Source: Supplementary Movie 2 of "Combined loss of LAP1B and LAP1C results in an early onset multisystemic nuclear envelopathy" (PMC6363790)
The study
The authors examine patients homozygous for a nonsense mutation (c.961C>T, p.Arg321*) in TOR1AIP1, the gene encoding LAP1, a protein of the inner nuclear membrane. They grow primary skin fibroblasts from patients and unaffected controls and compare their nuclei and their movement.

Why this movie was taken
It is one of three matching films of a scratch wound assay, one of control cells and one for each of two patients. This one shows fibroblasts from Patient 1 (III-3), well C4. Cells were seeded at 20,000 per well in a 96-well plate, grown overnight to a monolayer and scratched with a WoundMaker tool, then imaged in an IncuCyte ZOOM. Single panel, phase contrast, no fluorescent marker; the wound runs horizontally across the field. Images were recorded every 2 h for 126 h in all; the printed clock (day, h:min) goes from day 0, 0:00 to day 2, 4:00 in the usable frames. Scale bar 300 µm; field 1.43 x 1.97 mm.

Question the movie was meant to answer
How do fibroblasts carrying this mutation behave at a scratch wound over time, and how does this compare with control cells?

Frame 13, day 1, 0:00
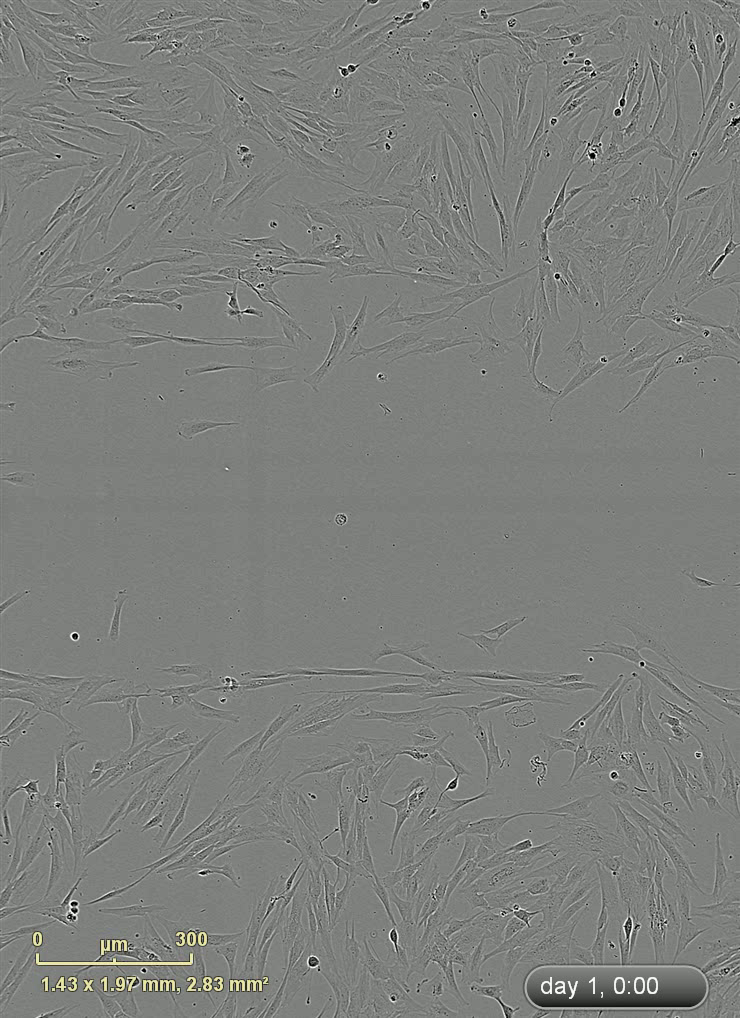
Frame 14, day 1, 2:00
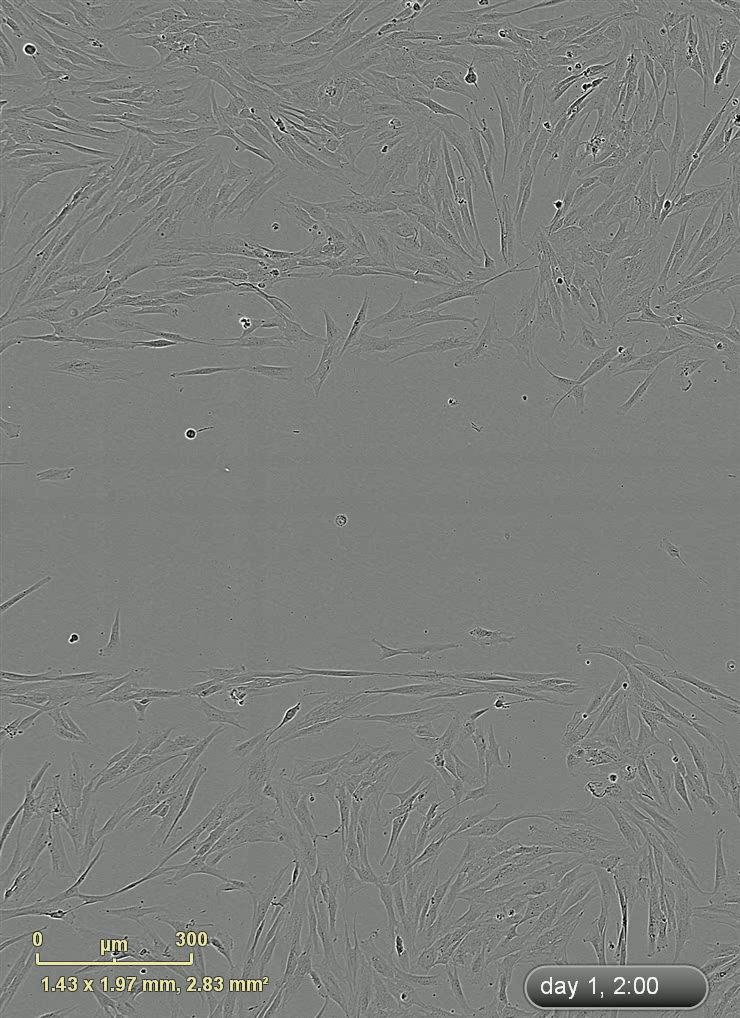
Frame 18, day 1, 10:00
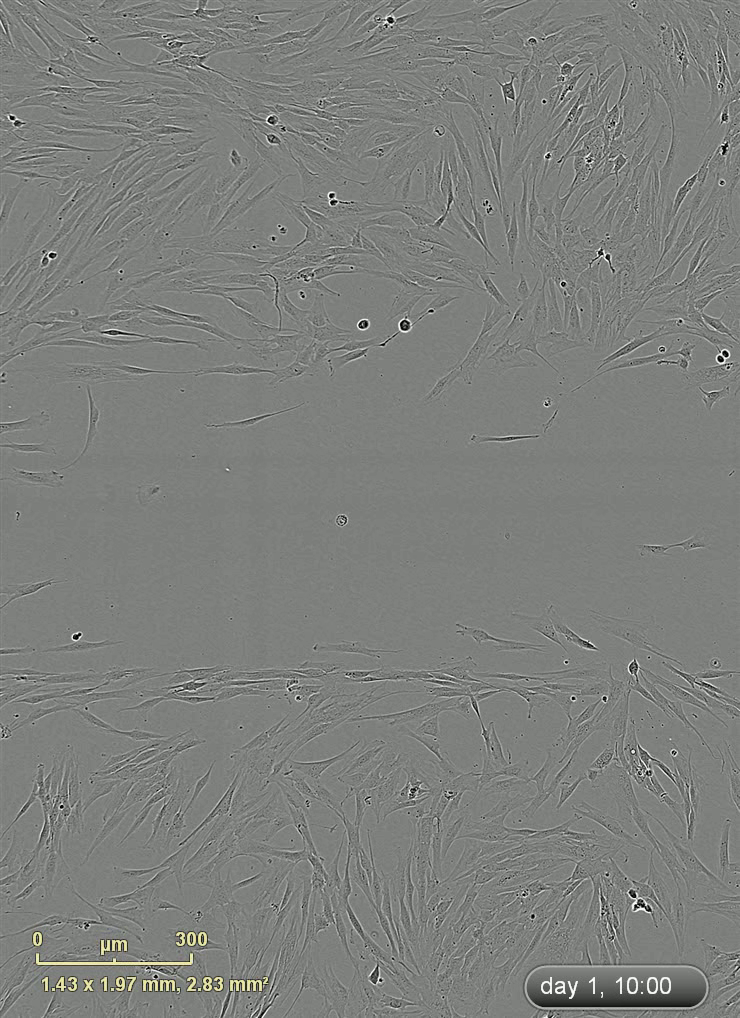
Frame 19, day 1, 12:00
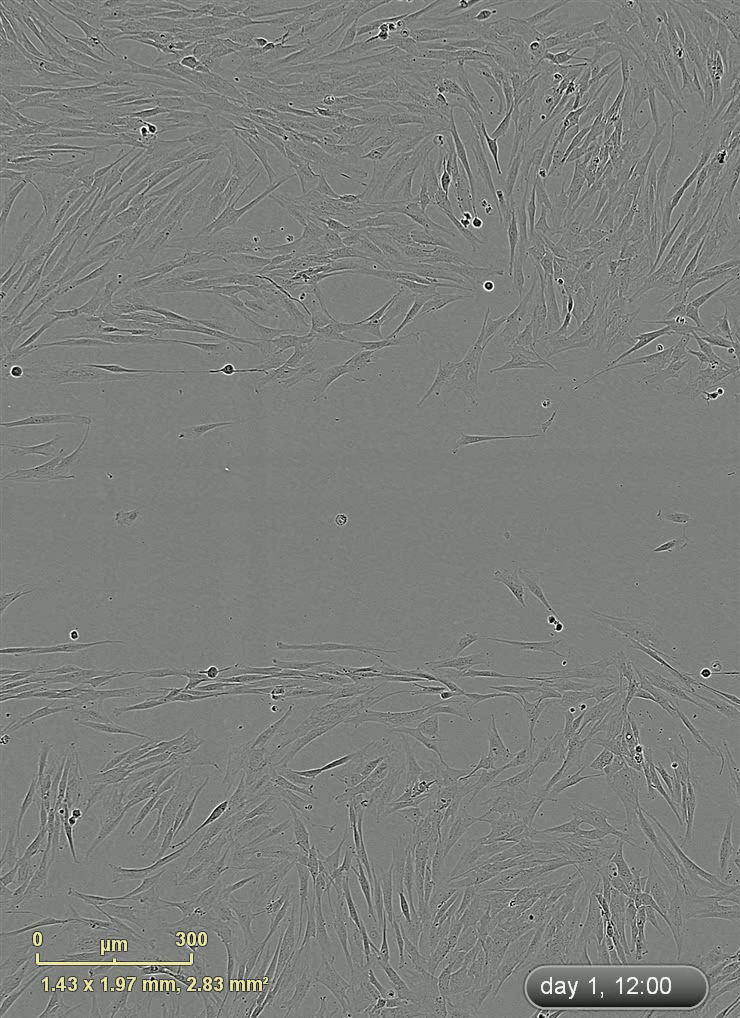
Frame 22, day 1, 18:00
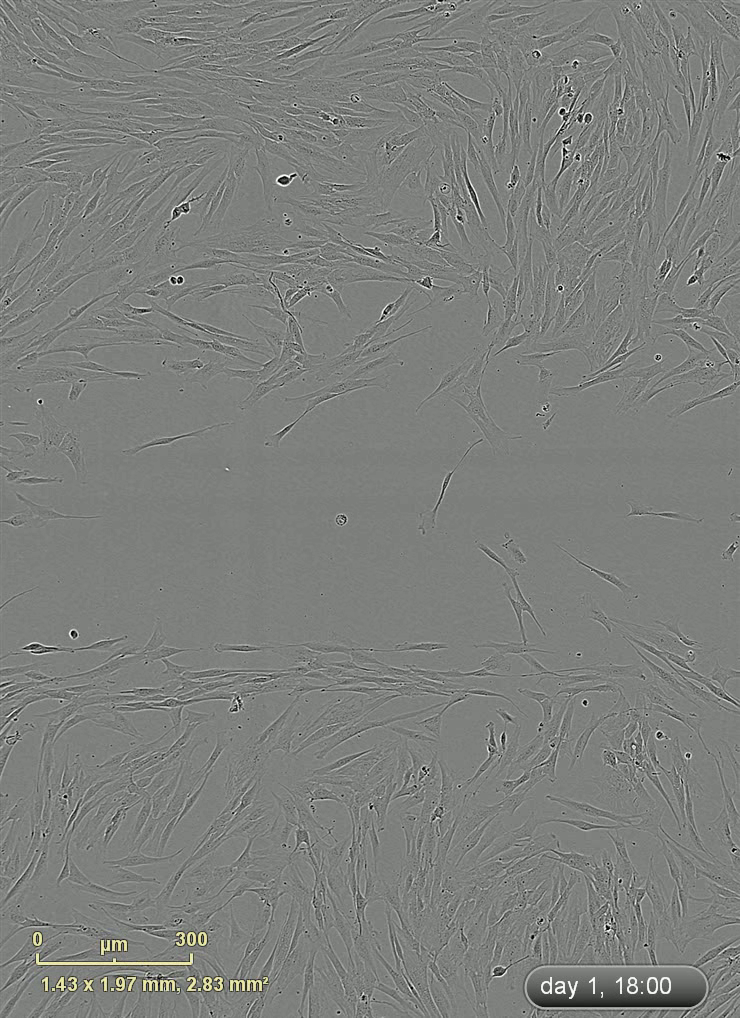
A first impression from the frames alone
Fibroblasts form a lasting cable along the lower edge, while the upper edge stays looser. At day 0 the lower-edge cells are mixed in orientation. By day 1, 0:00 many lie nearly end to end along the wound, and this strip thickens but persists to day 2, 4:00. The upper margin never forms an equally straight strand, although some of its cells also lie along the wound. According to the notes, the Patient 2 film shows similar strands while control edge cells mostly point into the gap. The pattern is seen. Its cause is inference: a groove or residue left by the scratch, boundary alignment at low density, or poor polarity without LAP1. The asymmetry between two edges of the same genotype favours a local substrate cue at least in part.

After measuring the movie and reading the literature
Fixed lines may align fibroblasts at scratch wounds
Patient skin fibroblasts line up in a lasting strip along one edge of one scratch wound; in the second patient's film a straighter strip forms out in the gap along fixed unseen lines, so marks in the dish surface are at least as plausible a cause as the gene defect, though no mark was seen.

The tests that would settle the cause, a surface scan, a barrier wound, matched control wells and orientation scored after LAP1 re-expression, cannot be run on these films. The one direct look for marks found none in Patient 1 and was blind in Patient 2. What follows is a pattern that is seen and a cause that is not established.

When a sheet of fibroblasts is scratched, margin cells normally turn into the gap. In the single Patient 1 well, one of two margins does otherwise. From 12-16 h its cells settle nearly end to end along the wound. Alignment in that strip rises from S 0.44 to 0.82 at 24 h and 0.86 at 52 h, and is 0.69 at frame 60, while cells deeper in the sheet stay unaligned. The strip keeps its height for 64 h, then shifts, with no peak there at the end. The upper margin also aligns, to S 0.74 at 30 h, but loses it and moves on. The observation holds, with the correction that the upper edge is less lasting, not unaligned.

The Patient 2 film is the strongest hint about cause. There the strands lie in the gap. Of 24 object sightings in those rows over six frames, 20 lie within 10 degrees of the wound axis, against 0 of 7 in neighbouring rows. The same cells recur and the rows were picked after the strip was seen, so this describes more than it tests. Cells at opposite sides share heights before they join, and one spreads into a T on reaching a line. Two row peaks hold to the last frame, though the cells scatter more about them late. The sheet above points into the gap (S about -0.65). A fixed surface cue fits this best; the lowest line is close to the advancing front, so a free edge may add to it.

In Patient 1 the case is even-handed. A steady height and unequal margins favour a local cue. A wavy strip starting at a sparser edge, and gap cells that lock to no line (2 of 15 sightings, against 3 of 12 in control), favour plain edge alignment. I put a substrate cue at 45%, edge alignment at 35%, LAP1 at 15%. The control well forms no lasting strand, but it is one denser well that closes early.

The paper does not mention alignment or marks. Guidance by ridges is known, as is matrix damage by scratching. What is left is a caution about scratch confluence in such wells. Slower random motility in Fig. 6b stands apart from it.

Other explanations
1. Free-edge alignment of spindle cells in a sparse sheet, no substrate mark (about 35% as main cause in Patient 1). For: the band begins at the margin, is wavy, the upper edge aligns briefly (0.74 at f16), and open-gap cells are not aligned (2 of 15). The sheet is sparser at start (outside occupancy 0.94-0.98 against 1.00; blue holes in Fig. 6a). Control's upper edge reaches 0.60 at f11. Against: one height for 64 h, and the difference between edges.
2. Loss of LAP1 impairs polarity, so cells lie along the edge (about 15%). For: 2 of 2 patient wells have a strand, 0 of 1 control; the paper cites LAP1/torsinA as needed for centrosome orientation. Against: Patient 1's two edges differ; Patient 2's upper sheet lies across the wound (S -0.62 to -0.68, rows 330-380, a check, f20-f27), so that line can orient toward a gap. A mixed cause is not excluded.
3. Cells following each other or tracks of deposited matrix (about 5% in Patient 1; the likeliest rival in Patient 2). For: cells travel end to end. Against: in Patient 2 cells at opposite sides share heights before joining.
4. Image artefact: rejected. Dark bands at y~460-535 occur in all three films, control included, and do not coincide with the Patient 1 strand.
5. Chance nematic domain: cannot be excluded with one well; vertical 50 px strips reach S 0.68 in Patient 1, below the band's 0.82-0.86.

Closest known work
Nearest opened: PMC10372565, fibroblasts on 1.5 µm ridges 60 µm apart align along them and cross them less. Same: spindle fibroblasts held along sparse lines (Patient 2's are about 77 and 43 µm apart). Differs: made ridges, no wound. Left as new: only that such strands appear in this scratch film, in one patient well clearly and one uncertainly.
PMC3194834 (opened): Cx43-null fibroblasts at a scratch lose polarity and close slowly; orientation is randomised, no cable.
PMC12731330 (opened): review saying scratching may damage or remove matrix; passages returned do not describe alignment on marks.
PMC521074 (opened by keyword; only the abstract passage returned): pin-array assay 'mechanically scratching the cell substrate'.
PMC8064576 (opened by keyword): compares scratch with barrier removal; no alignment passage returned.
PMC7357833 (abstract only): contact guidance on fibronectin lines.
PMC8478414 (abstract only): fibroblasts in confined monolayers align radially at the boundary.
PMC13282567 (abstract only): prelamin A polarity defects.
Ten searches found no open report of fibroblast strands on scratch marks; this is not proof of absence.

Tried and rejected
Direct view of grooves: only shared camera bands seen; the test was blind to Patient 2's lines, so its silence means little. Isolated gap objects, first version: Patient 1 S 0.21 (CI 0.03-0.39, 53 tracks), control 0.15 (-0.07-0.36, 33), Patient 2 -0.02 (10 tracks); many labels sat on debris, so not used. Second version with larger objects: labels fall on cells in the overlay but many cells are missed, and none is separated in the Patient 1 band. Patient 2 fronts by mask: sheets merged by background texture, so no edge values; occupancy unreliable early. My earlier wording that Patient 2 cells align before any sheet reaches them, and 90-150 px from the margin, is narrowed: the lowest line lies near the advancing lower front and some cells leave a clump at the left. The reader's 'similar strands' in Patient 2 is corrected: mid-gap and straighter.

